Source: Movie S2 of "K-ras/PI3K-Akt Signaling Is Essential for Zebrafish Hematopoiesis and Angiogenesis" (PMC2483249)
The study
The authors lower K-ras protein in zebrafish embryos by injecting antisense morpholinos against k-ras mRNA into the yolk at the 1- to 4-cell stage, and examine blood and blood vessel formation. They also test rescue by injected mRNAs and the effect of pathway inhibitors.

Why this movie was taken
It is part of the live description of morpholino-injected embryos, and is the counterpart of a movie of the same region in a wild type embryo (Movie S1). It shows the heart region of one live k-ras-MO injected embryo at 2 days post fertilization. The caption does not say which of the two k-ras morpholinos was used. Single panel, apparently transmitted light, with no fluorescent marker or stain mentioned; colours do not report any molecule. No clock, scale bar or labels are visible in the frames supplied; frame interval, playback speed and scale are not given. Of 414 frames, about 276 are distinct, so some are repeats.

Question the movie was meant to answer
What do the heart and its contents look like over time in a live embryo injected with k-ras morpholino?

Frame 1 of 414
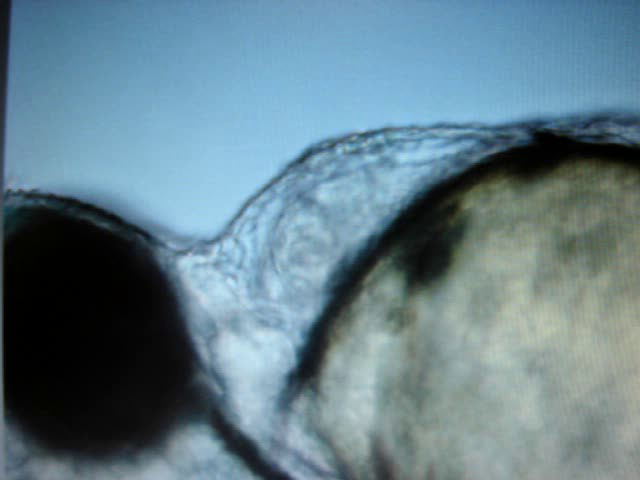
The embryonic heart lies in the pericardial cavity, wedged between the darkly pigmented eye and the large yolk and covered by a thin body wall. By 2 days a zebrafish heart normally has an atrium and a ventricle, each with a contractile myocardial wall lined by endocardium. Blood returning across the yolk enters the atrium, passes through the ventricle and leaves by the outflow tract toward the gill arches. Primitive red cells, made earlier in the trunk's intermediate cell mass, normally crowd that stream, so the heart's contents report both blood production and flow.

K-ras is a small GTPase that relays growth-factor receptor signals, through pathways such as Raf/MEK/ERK and PI3K/Akt. With its translation blocked, the movie asks whether the heart still forms and beats, and whether it has blood cells to pump.

Here the embryo has built a recognisable heart: curved, nested wall contours enclose a rounded chamber against the yolk, though I cannot say securely which chamber. Its interior is pale and translucent, with no obvious dense stream of red cells. That suggests few cells inside, but sparse cells could be missed at this resolution, and one still cannot show beating or flow. The clear space around the heart is probably pericardial fluid; without the wild type alongside, I would not call it oedema.

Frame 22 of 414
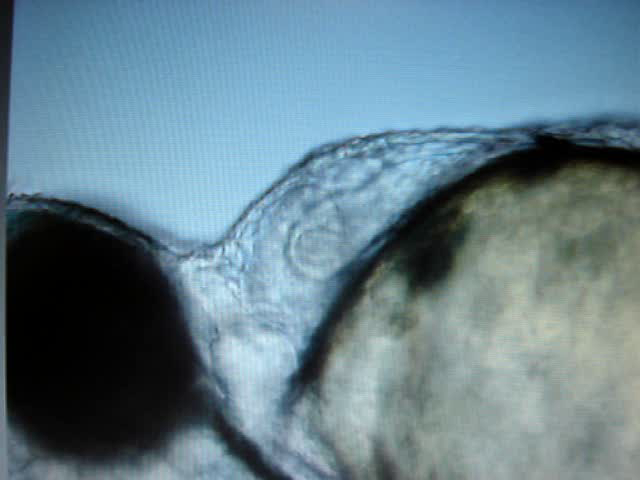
The heart is beating: its myocardium reshapes the chamber while the eye, yolk and body wall stay almost still, so the movement belongs to the heart and not to the whole embryo. A little over one beat passes here. The chamber starts compact and blurred, swells into a tall, sharp oval reaching toward the body wall, then its inner outline flattens, the outer contour shrinks to a compact ring, and it is opening again by the current frame. The tall phase is probably filling and the flattening and shrinking contraction, though the wall also moves through focus.

Tissue beside the yolk does the reverse: thick when the chamber is compact, a thin streak when it is tall. This is probably an atrium emptying into a ventricle.

In zebrafish, pacemaker cells at the inflow end start a wave of depolarisation, and calcium entry then makes the sarcomeres shorten. Enough of that machinery evidently works in this morphant. The ring's double outline may be myocardium and endocardium separated by cardiac jelly.

The lumen stays pale, with no dense bolus of red cells. This strengthens the impression of few circulating cells, but cannot separate failed blood formation from cells held elsewhere, or show whether plasma flows.

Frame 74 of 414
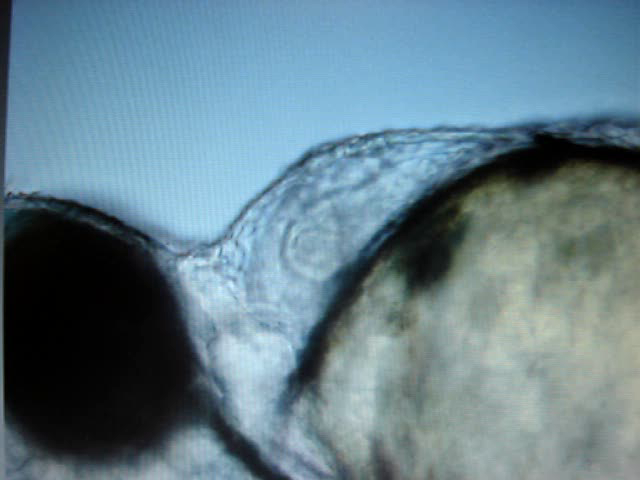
The heart keeps beating, and its two chambers may be working in alternation. About three beats pass in this interval, one roughly every 17 frames. The rounded chamber repeatedly narrows its inner outline to a flattened oval while a broader outer contour persists, then becomes compact and opens again: it stands tall toward the body wall past mid-interval, and now is a rounded, opening ring. The tissue against the yolk begins to bulge as the inner outline flattens, stays thick while the chamber is compact, and thins to a streak as the chamber reopens. This would fit an atrium filling while the ventricle contracts, then emptying into it, although the heart rocking through focus could mimic part of it.

The inner outline changes more than the outer, as expected if shortening, thickening myocardium pushes jelly and endocardium inward.

The lumen stays pale through these repeated changes, so the apparent shortage of cells is not explained by a heart at standstill. The dark yolk margin could still hide some cells. Without a clock, the beat count cannot be turned into a rate per minute.

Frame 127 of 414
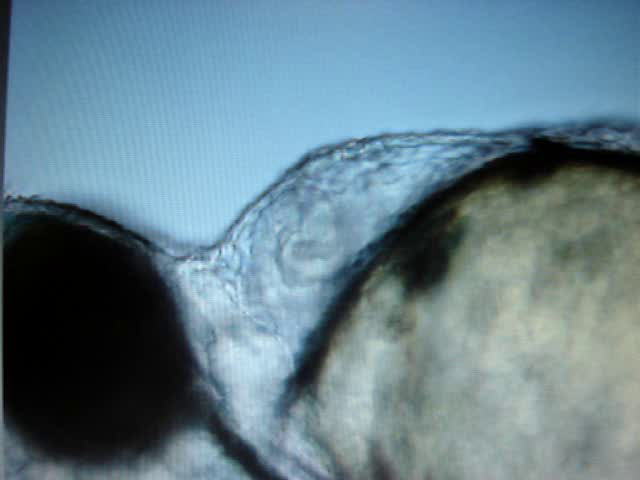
The heart returns to similar shapes about every 17 frames, three times in this interval, so the morphant's contractions are sustained, coordinated and evenly spaced rather than isolated twitches. The chamber's inner outline flattens inside a tall outer wall, the whole ring becomes compact and then blurs, and a tall, sharply outlined oval follows before the inner outline flattens again by the current frame. Such repetition implies that excitation still spreads through the myocardium and that the wall relaxes between contractions.

The tissue beside the yolk is only a modest dark band when the inner outline is flattest, as now, and most swollen near the ring later, when the chamber is compact. This lag is expected if the flat outline marks early contraction and the atrium goes on filling while the ventricle finishes emptying. Rocking of the looped heart could still contribute.

A few faint specks inside the tall oval could be blood cells or endocardial texture. No dense bolus appears, so the heart is probably pumping cell-poor fluid, although flow itself remains unseen.

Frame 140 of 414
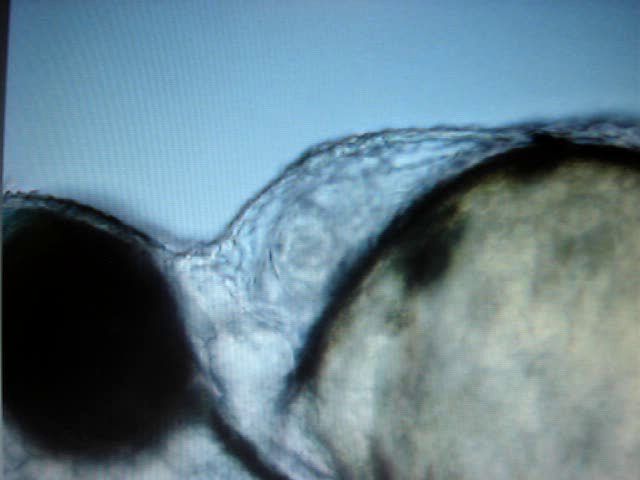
The chamber goes from early to complete contraction, so this interval probably captures the ventricle emptying and the atrium just beginning to empty after it. At first the inner outline is a narrow slit inside a tall outer wall. The inner outline then rounds up, but the whole chamber shrinks: its upper lobe pulls away from the body wall, a pale gap opens there, and a small round ring remains. The rounding is therefore not refilling, because the outer wall is at its smallest.

The tissue along the yolk is a broad, speckled band while the slit is present, gathers into a bulge beside the compact ring, and by the current frame has begun to thin, starting away from the ring. An atrium that fills during ventricular contraction and then contracts from its inflow end would look like this, though rocking through focus remains possible.

The small lumen is faintly grainy but still pale. No crowd of red cells is seen leaving the chamber or waiting beside the yolk, although a few cells could go unresolved.

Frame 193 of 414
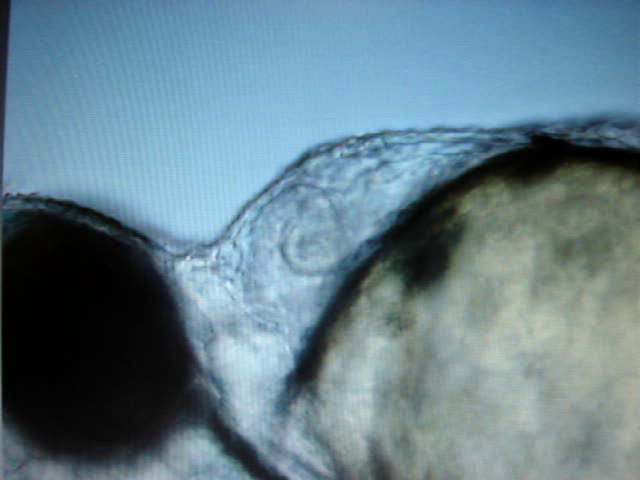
The heart is beating with a steady rhythm: three beats pass in this interval, about 17 frames each. In each, a tall chamber reaching toward the body wall flattens its inner oval within a persistent outer wall, shrinks to a compact ring, softens and grows tall again. The matching shapes recur after equal spacing, as expected if pacemaker firing and conduction keep regular time.

Tissue beside the yolk bulges and darkens as the inner outline flattens and the chamber shrinks, and is thin again just before the chamber stands tall. The order repeats from beat to beat, which strengthens the case for two chambers working out of phase, probably atrium filling as ventricle empties and then emptying into it, though rocking of the looped heart could still contribute.

The tall chamber now shows only faint interior texture, with no dense red-cell stream. The morphant's pump therefore works repeatedly, while its contents still look cell-poor; why cells are scarce remains unresolved.

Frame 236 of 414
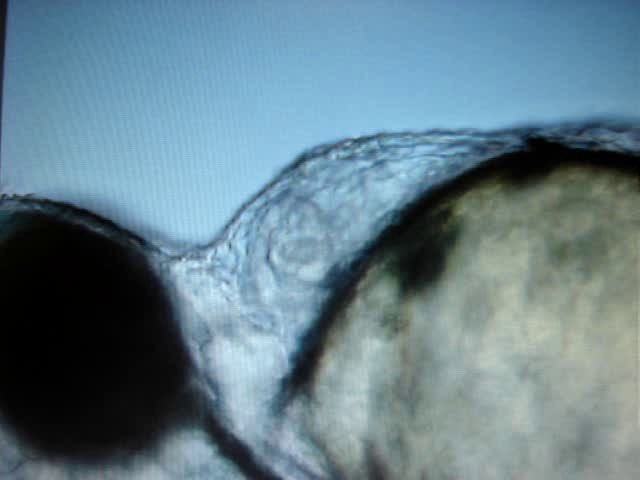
The heart keeps cycling without visible weakening: over about two and a half beats the chamber swings between a tall, notched shape reaching toward the body wall and a compact ring with a small inner oval. A curved band on the head side of the chamber stands out whenever the ring is compact and fades when it is tall. It is at least partly the chamber's own outer wall, which slides toward the head as the chamber tightens and back toward the yolk as it fills; a neighbouring segment, perhaps toward the outflow tract, may overlap it.

The tissue beside the yolk is thick and dark with each compact ring and a thin streak as the chamber becomes tall. It is thick with a small, rounded lumen as well as with a flattened one, so overall chamber size is the better guide to how full the yolk-side tissue is. This still fits alternating chambers.

The compact lumen looks slightly grey, which could be a few cells or overlapping wall. No dense red-cell stream appears, so the contents still look cell-poor despite repeated contraction.

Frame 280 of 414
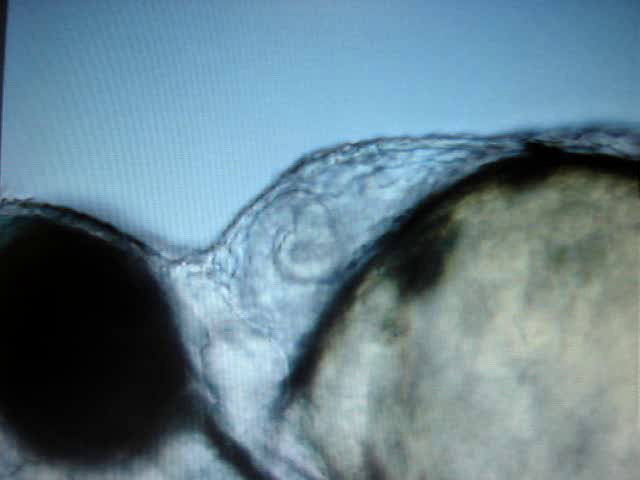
The heart goes on beating, and the filled chamber takes on a notched, two-lobed outline as contraction begins. About two and a half beats pass. In each, the compact ring first opens into a tall, smooth outer contour around a round inner ring. A notch then appears on the side facing the body wall, dividing a narrower upper lobe from the lower one, and the inner oval flattens below it; the current frame is near the start of that step. The notch may be an infolding of the contracting wall or the edge of a neighbouring segment. Tilting of the looped heart could also produce it, so I cannot say that the two lobes are one continuous lumen.

The tissue beside the yolk again thickens with the compact ring and is thin at the start of the opening, consistent with alternating chambers. Even the fullest lumen is pale and only faintly grainy. Cells packed against a contracted wall should spread into view here, so the cell-poor reading gains support.

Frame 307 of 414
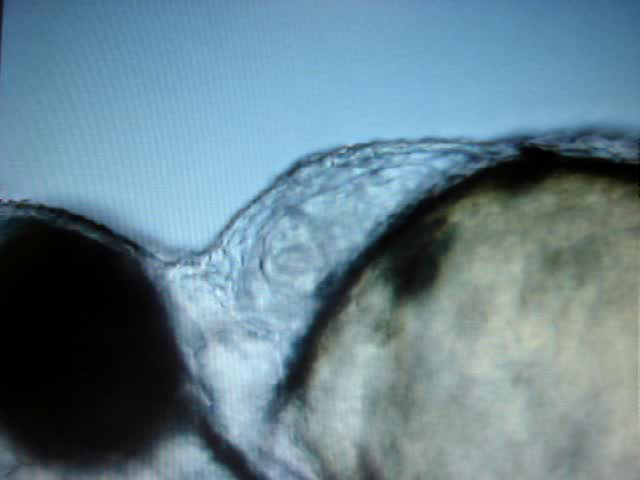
The heart completes another contraction and refilling and is strongly contracted again by the current frame, about one and a half beats later. The notched lumen collapses to a small inner oval, the chamber reopens as a tall outer contour around a sharply outlined round ring, and then the inner outline flattens and the outer wall shrinks to a compact ring. The whole chamber also shifts slightly toward the head as it tightens and back toward the yolk as it opens. The tissue beside the yolk thickens with each headward shift and thins at each opening, so a filling atrium may be nudging its neighbour, although the contracting wall could simply be pulling the looped heart.

The squeezed lumen looks grey, but that tone clears on reopening, which suits crowded inner wall better than trapped blood. No dense red-cell stream appears, so the heart still looks cell-poor while beating.

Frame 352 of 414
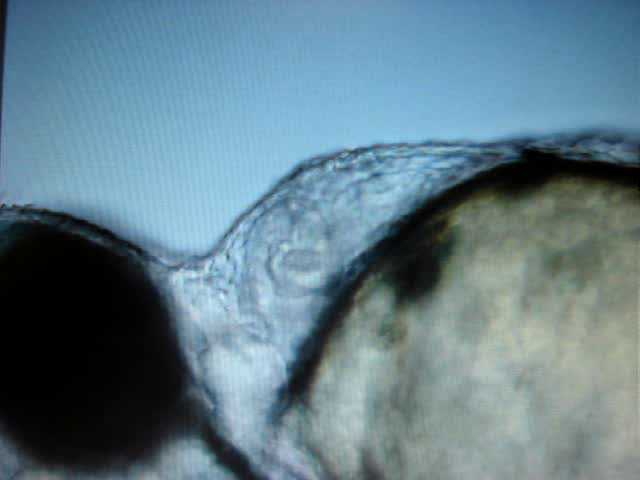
The heart is still beating at about 17 frames per beat, the same spacing as earlier, so pacing and conduction remain steady late in the recording. Between two and three beats pass. The chamber still goes through its full range: inner oval flattened inside a broad outer wall, compact ring beside a bulging yolk-side tissue, then the tall, smooth contour reaching toward the body wall, which returns just before the current frame. Filling therefore shows no obvious weakening, although small losses of excursion could not be seen.

The current inner oval is flat and thick-walled, as expected early in contraction, while the tissue along the yolk forms a broad, speckled band. That pairing again fits a filling atrium beside an emptying ventricle, with rocking still possible.

The small lumen looks grey again, but in the tall phase just before it the lumen was paler, with only fine texture. That suits crowded wall better than a mass of trapped cells. No dense red-cell stream appears, so the contents still look cell-poor.

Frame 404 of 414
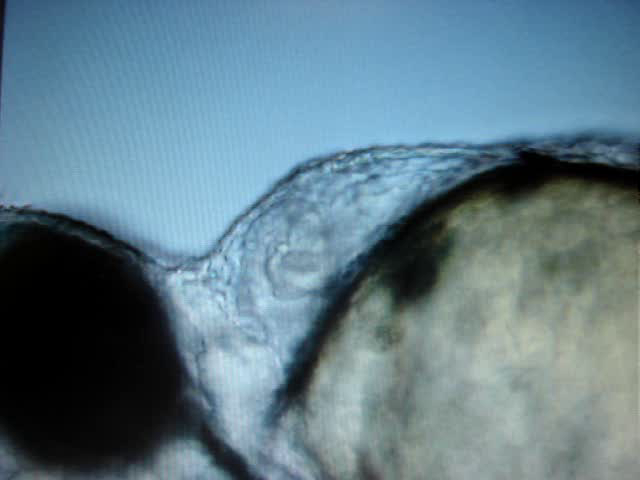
The heart keeps beating nearly to the end of the recording, so in this morphant the myocardium sustains repeated contraction and relaxation throughout the clip. Three beats pass here. The flattened oval lumen returns at nearly even spacing, four times including now. Between these returns the chamber shrinks to a compact ring, passes through a thick-walled state with a very small central lumen, and then fills to a tall, smooth oval. These are successive phases of each beat, rather than a change in heart function.

The smallest lumen is round and the flat oval comes just after the tall phase, so the flat oval is part-way through emptying and not full contraction, unless tilt alters its shape. The tissue along the yolk is thick and speckled as the oval flattens and the ring shrinks, and thin just before the chamber stands tall. Atrium and ventricle alternating explains this order well, but rocking of the looped heart is not excluded.

No dense red-cell stream appears in any phase. The contents still look cell-poor, which a stopped heart cannot explain; failed blood formation and cells retained elsewhere both remain possible.

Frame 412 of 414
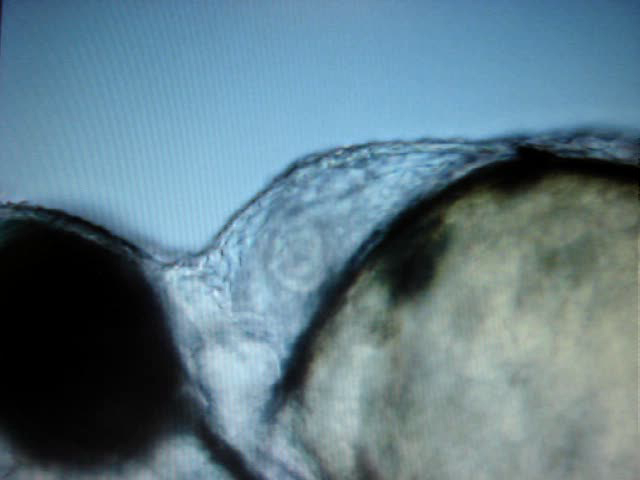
Within part of a single beat, the tissue along the yolk appears to empty. It begins as a broad speckled band, narrows to a local bulge beside the chamber, and is now a thin margin. The last part to thin lies nearest the ring, as expected if an atrium contracts from its inflow end toward the ventricle, although the looped heart could also be rolling out of view, and the whole embryo slides a little here.

Meanwhile the ring's flat oval lumen rounds up as the outer wall shrinks, then becomes a small, soft-edged circle within a thick wall. The chamber is therefore at or just past full contraction while its neighbour empties. A thin yolk margin beside a small, soft ring has appeared at this point in earlier beats, briefly, just before the chamber grew tall. So the pairing with thick yolk-side tissue holds through contraction and gives way for an instant, as expected if atrial contraction comes just before the ventricle widens.

No dense red-cell stream crosses between them, so this morphant's heart still looks cell-poor while beating; the cause remains unresolved.

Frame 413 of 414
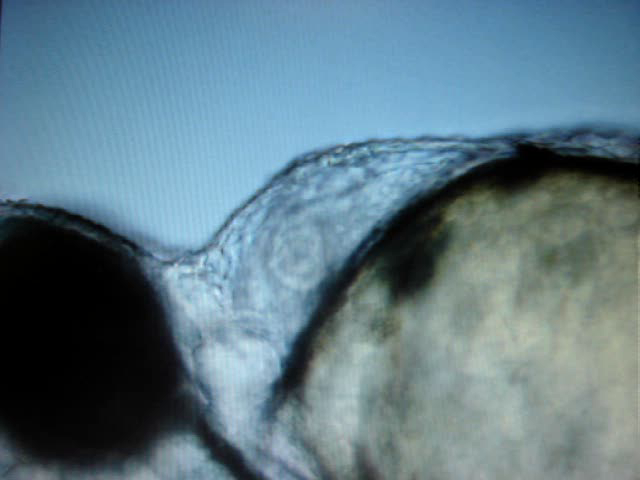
The heart barely changes over this single-frame step, so it is caught within one phase of a beat. The tissue along the yolk stays a thin margin, still in the emptied-looking state it had just reached. The ring keeps its thick wall, and its inner outline is slightly clearer and perhaps a little wider. Early ventricular filling after the atrium empties would look like this, but so would a small shift in focus, and the eye, yolk and body wall shift slightly together too. The step itself adds nothing about chamber alternation, which rests on the order repeated over some 24 beats.

The lumen and the space beside it remain pale, with no dense red-cell stream. Across the recording, this morphant's heart has formed and beats repeatedly, yet its contents look cell-poor. In the wild type movie of the same region, red blood comes and goes with the beat along the yolk, in the chamber and toward the outflow; nothing like it appears here. Reduced blood formation is one plausible cause, but the heart region alone cannot exclude cells held elsewhere or show how much plasma flows.

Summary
The heart is a muscular pump. Pacemaker cells set its rhythm, the myocardium shortens and relaxes, and the lumen should carry primitive red cells from yolk to gill arches. In this 2-day k-ras morphant, a heart with nested walls has formed between eye and yolk (frame 1). It is clearly beating by frame 22 and repeats the same cycle about every 17 frames, some 24 beats in all, with no visible drift in rhythm or lasting weakening. In each beat the tissue beside the yolk thins, the neighbouring chamber then stands tall against the body wall (frames 59, 193, 346), its inner outline flattens inside the outer wall (127, 352, 404), and the whole chamber shrinks to a compact ring (140, 236) while the yolk-side tissue swells again. This order fits an atrium emptying into a ventricle. Frame 412 shows the brief moment between the two, with the yolk side emptied and the chamber not yet widened. Rocking of the looped heart could mimic part of it. The image refreshes only about 3.4 times per beat, so the order assumes that no faster beat is being missed. There is no clock; if the file plays in real time at 30 frames per second the rate is near 105 beats per minute, against averages of 75 at 50 hours and 92 at 70 hours in one study [PMC3751826]. The lumen stays pale, with no dense red-cell stream in any phase.

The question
The movie answers most of it. The morphant's heart is a recognisable, regularly beating structure with probable atrioventricular alternation, and its contents look cell-poor, most convincingly in the wide openings (frames 59, 193, 280, 346), where crowded cells should have spread into view. In the companion wild type movie, red blood pulses with the beat in three places: along the yolk, in the chamber and toward the outflow. The morphant's lumen shows no comparable red pulse. A faint red colour around the heart at 48 hours also marks reduced primitive red cells in klf1-klf17 mutants [PMC10415360]. The grey tone of the narrowed lumen (236, 352) is more likely overlapping wall than blood, since it lightens when the chamber opens. Sparse cells may go unresolved or hide at the dark yolk margin, and plasma flow is not visible. One embryo of each kind, differently mounted, cannot show that K-ras loss caused the difference, or whether cells were never made or were held elsewhere.

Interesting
1. The myocardium beats rhythmically although the lumen looks cell-poor. Contraction may therefore tolerate reduced K-ras better than blood supply does, or residual K-ras may suffice. Lack of cells need not stop the heart, because zebrafish embryos survive several days without circulation [PMC7554775]. I am confident of the beating, not of the cause. Test with high-speed imaging, gata1 and myocardial reporters, knockdown measurement and mRNA rescue.

2. A wide gap separates inner and outer outlines, and the inner one changes more early in contraction (frames 74, 127, 352). This could be cardiac jelly, the matrix between myocardium and endocardium [PMC8752364], perhaps retained because few cells load the flow. My confidence is low, because a tilted section through muscle or an overlapping segment would look similar. Test with myocardial and endocardial reporters and a hyaluronan probe, beside wild type.

3. Yolk-side tissue and chamber move out of step in a repeatable order, and the yolk-side tissue thins first away from the chamber and last beside it. This is probably normal atrial contraction from inflow to ventricle, and wild type red blood along the yolk and in the chamber also peaks about half a cycle apart. My confidence is moderate, since rocking remains possible. Test with calcium imaging in both chambers and with tracer particles to reveal flow and backflow.

